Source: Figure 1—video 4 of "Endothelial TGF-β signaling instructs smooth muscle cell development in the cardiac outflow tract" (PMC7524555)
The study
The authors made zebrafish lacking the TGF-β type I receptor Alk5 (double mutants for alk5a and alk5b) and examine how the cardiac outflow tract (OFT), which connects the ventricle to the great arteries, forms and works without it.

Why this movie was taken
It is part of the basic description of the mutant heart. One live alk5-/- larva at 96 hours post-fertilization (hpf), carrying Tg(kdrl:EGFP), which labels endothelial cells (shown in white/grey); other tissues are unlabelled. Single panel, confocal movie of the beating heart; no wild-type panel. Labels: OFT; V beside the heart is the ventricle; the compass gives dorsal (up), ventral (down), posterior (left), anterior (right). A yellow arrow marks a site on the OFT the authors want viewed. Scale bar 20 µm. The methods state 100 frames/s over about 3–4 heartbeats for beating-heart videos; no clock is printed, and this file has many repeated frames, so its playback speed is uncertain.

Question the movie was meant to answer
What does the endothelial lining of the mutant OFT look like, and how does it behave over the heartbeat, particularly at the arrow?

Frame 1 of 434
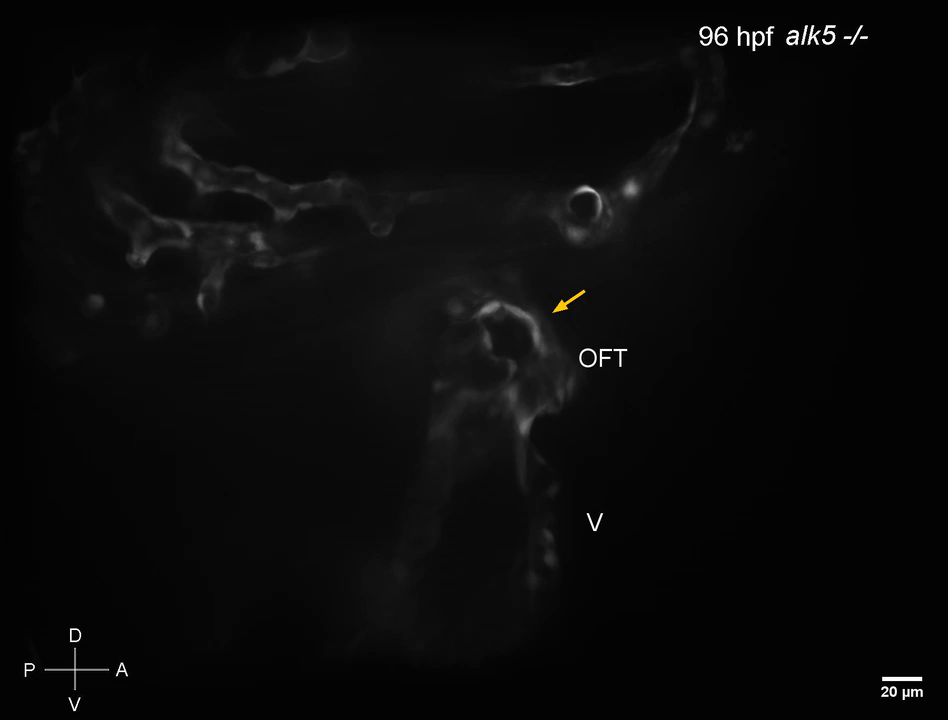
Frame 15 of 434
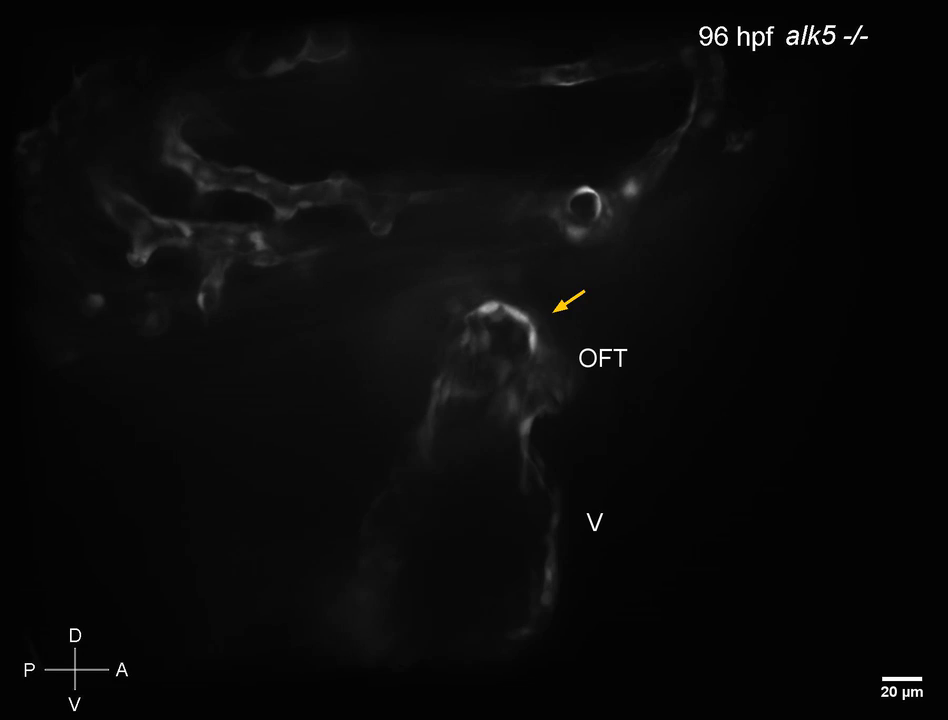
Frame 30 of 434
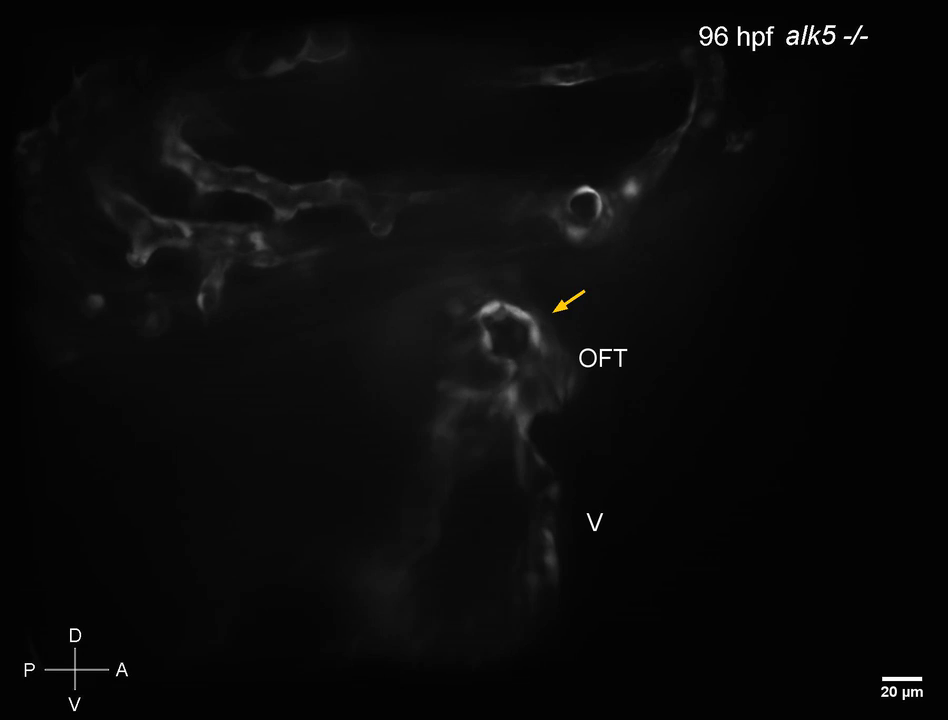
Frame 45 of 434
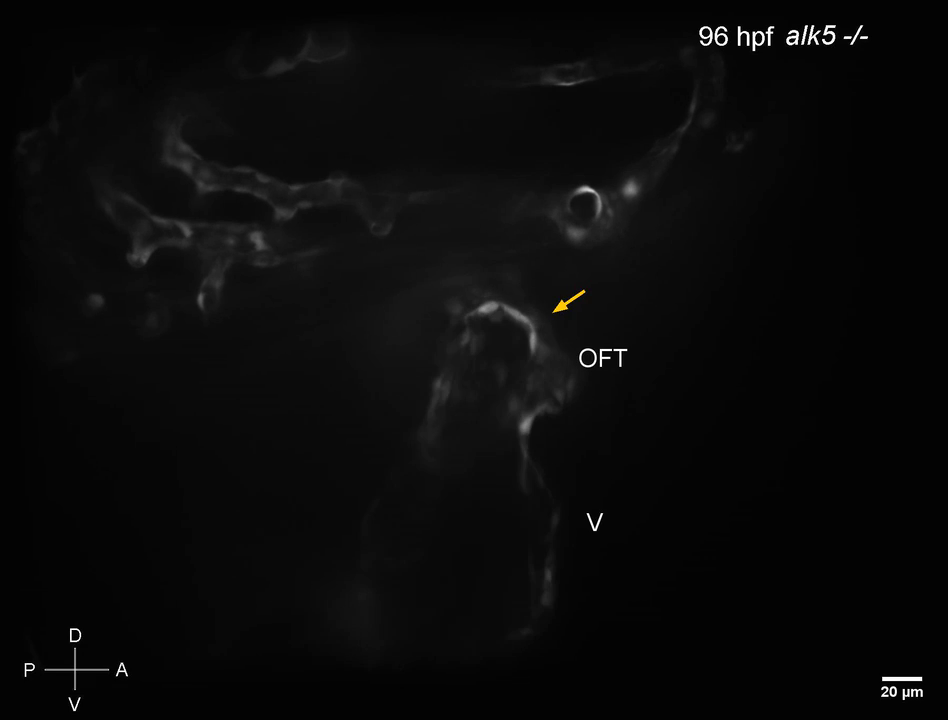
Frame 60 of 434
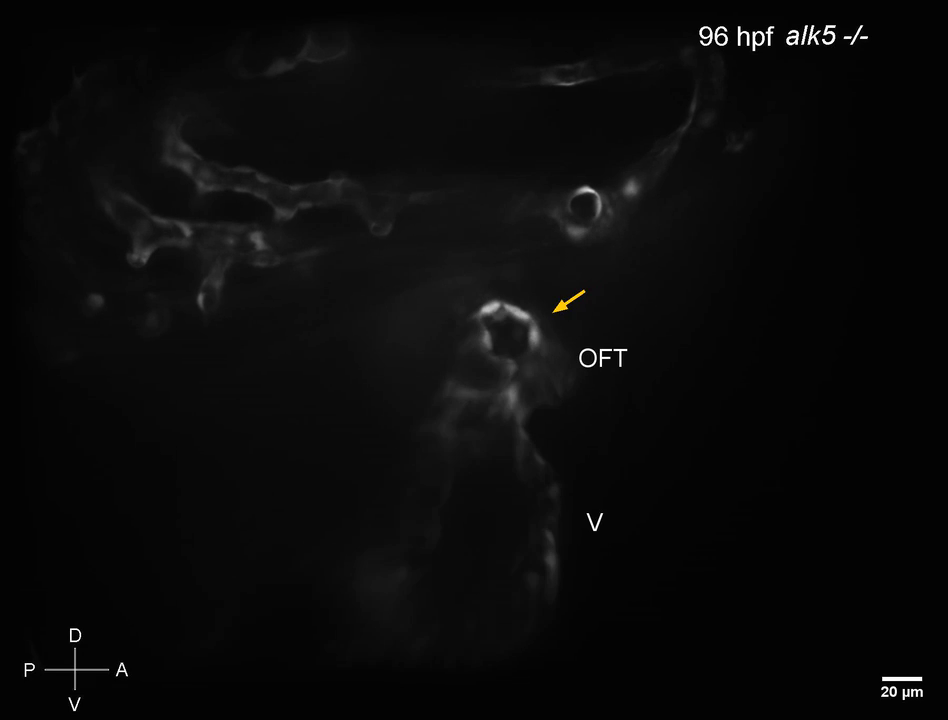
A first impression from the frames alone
The inner ring and the outer anterior wall deflate at different times, as if the OFT has two partly separate compartments. Seen: sorted by phase, the ring is already back to a lumen of about 20 µm in 135, 165/1 and 30, while the anterior wall is still fully extended. That wall shrinks only in 60 and has collapsed in 90 and 120. Both are wide in 75 and 105. Established: one elastic chamber should narrow roughly together as its pressure falls. Inference: blood may be held in a side pouch, or in an endothelium-lined space around an infolded inner lining, which empties later. With a weak matrix or muscle layer this could be an early aneurysm-like or dissection-like shape. A plane shift along a wide oblique tube could also produce the lag.

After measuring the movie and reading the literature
Outflow tract's inner and outer outlines change separately
In the one 96-hour mutant heart filmed, a small inner ring of lining cells re-forms about a third of a heartbeat before the outer bulge shrinks, but no blood was labelled and a shorter delay of a related kind is seen in control hearts, so a second chamber is not shown.

What could not be tested comes first: there is no 3D view, no blood label and no 96 hpf lateral control, so the cause of the lag is open. The movie shows one larva.

The outflow tract is an elastic chamber: the ventricle fills it, the inlet shuts, and the wall recoils. The question is whether an inner ring and an outer anterior bulge empty separately because there are two compartments.

The file contains 29 distinct images, each held about 15 frames, repeating every 11 images. Sampling is near half a beat, so the order in time is inferred. I took the order in which the ventricle-to-OFT passage is open during ejection.

Seen: the bulge is at full extent in 16 of 29 images. In 8 the ring is open; in the other 8, which are all the images of three consecutive phases, it is already closed. The bulge then shrinks and collapses (561, 544, 540 px). The lag is 0.27-0.35 beat, depending on the edge threshold.

What changes in the ring is largely not a wall moving inward. A second posterior contour and a floor come into view, and old and new contours coexist in several phases. The anterior ring wall shows no early fall. A band across the ventricle-OFT junction appears with the floor. This resembles folds closing an inlet, and normal fish have premature leaflets here by 96 hpf, but identifying this floor as a leaflet is inference. Local brightness changes suggest that tissue also moves through the focal plane.

Related delays occur at 78 hpf. The inlet closes before the body half-deflates in 4 of 4 wild-type beats (0.15-0.20 beat) and 3 of 3 mutant beats (0.10-0.12); in the rescued heart the proximal part narrows first in 3 of 3 beats (0.23-0.26). A lag alone therefore does not imply two chambers.

Against my reading: the 96 hpf lag exceeds all of these, the views and structures compared differ, the wild-type and 78 hpf mutant bodies deflate nearly together, and the bulge begins to extend before the ring opens. A second space is thus not excluded.

The paper already marks both outlines in this larva, the ring as the rim of a rupture and the outer line as the OFT wall, and reports dextran outside the endothelium in 7 of 11 mutants and 'vessel dissection'. A false lumen is essentially the authors' proposal; only the timing is new. I judge ordinary closure and recoil in a moving section more likely than two chambers.

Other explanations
1. The ring is the rim of an endothelial rupture (authors' reading, Figure 1L,L'). About 25%. For: authors outline it so; dextran lies outside the endothelium in 7/11 mutants, 0/10 wild types. Against: the lower rim is not visible in the 8 open-ring images; one plane cannot separate a hole from a tube cut across.
2. Two partly separate blood-holding spaces emptying at different times (reader's inference). About 15%. For: contours change separately in 8 of 8 images of three phases; lag longer than controls; bulge also leads on filling; authors describe dissection. Against: no blood or dextran label; ring change is largely a contour swap; 78 hpf mutant shows a single lumen.
3. Plane shift alone, no real timing difference. About 5% as whole cause, likely as a contributor. For: brightness changes above. Against: smooth 18 um edge motion.
4. Reversed time direction from aliasing. It would make the bulge fill with the inlet shut and the inlet open during ventricular filling; unlikely, but not excluded by the file, and retrograde flow is reported in these mutants. The separate timing would remain; which part leads would reverse.

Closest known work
Nearest: PMC7524555 (source, opened). Same larva, same two outlines, read as rupture/dissection. Left as new: only the phase lag and the open-ring phases.
PMC8990920 (ltbp1/ltbp3 mutants, opened in passages): OFT aneurysm, regurgitation, suggested disrupted endocardial layer; no lag in passages read.
PMC6779468 (OFT valve development, opened in passages): folding into premature leaflets by 96 hpf, reverse flow until 144 hpf; normal fish, no two-contour timing.
PMC13125888 (fbn3 mutants, opened in passages): bulbus dilation, valve defects; no lag in passages read.
PMC8596013 (trout bulbus compliance, abstract only): compliant bulbus protecting gill capillaries.

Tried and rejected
Global drift/focus: rejected, unrelated vessels move <=0.35 px and hold 21.3 grey levels. Noise: rejected by repeats. Edge threshold: changes the lag from 0.27 to 0.35, and the highest threshold (30) gives a jumpy edge (523 px in phase 2), so not precise. Ventricle area by threshold: almost no range, not used; ventricle judged by eye in a check. Wild-type row 350: posterior wall has two outlines, tracker may switch, not relied on. Inlet counts for mutant row 402 and rescue were unstable; mutant inlet closing also gave two extra crossings (84, 134) beside those used (41, 90, 140). An earlier draft put the 78 hpf mutant delay at about 0.06 beat; the per-beat test gives 0.10-0.12.

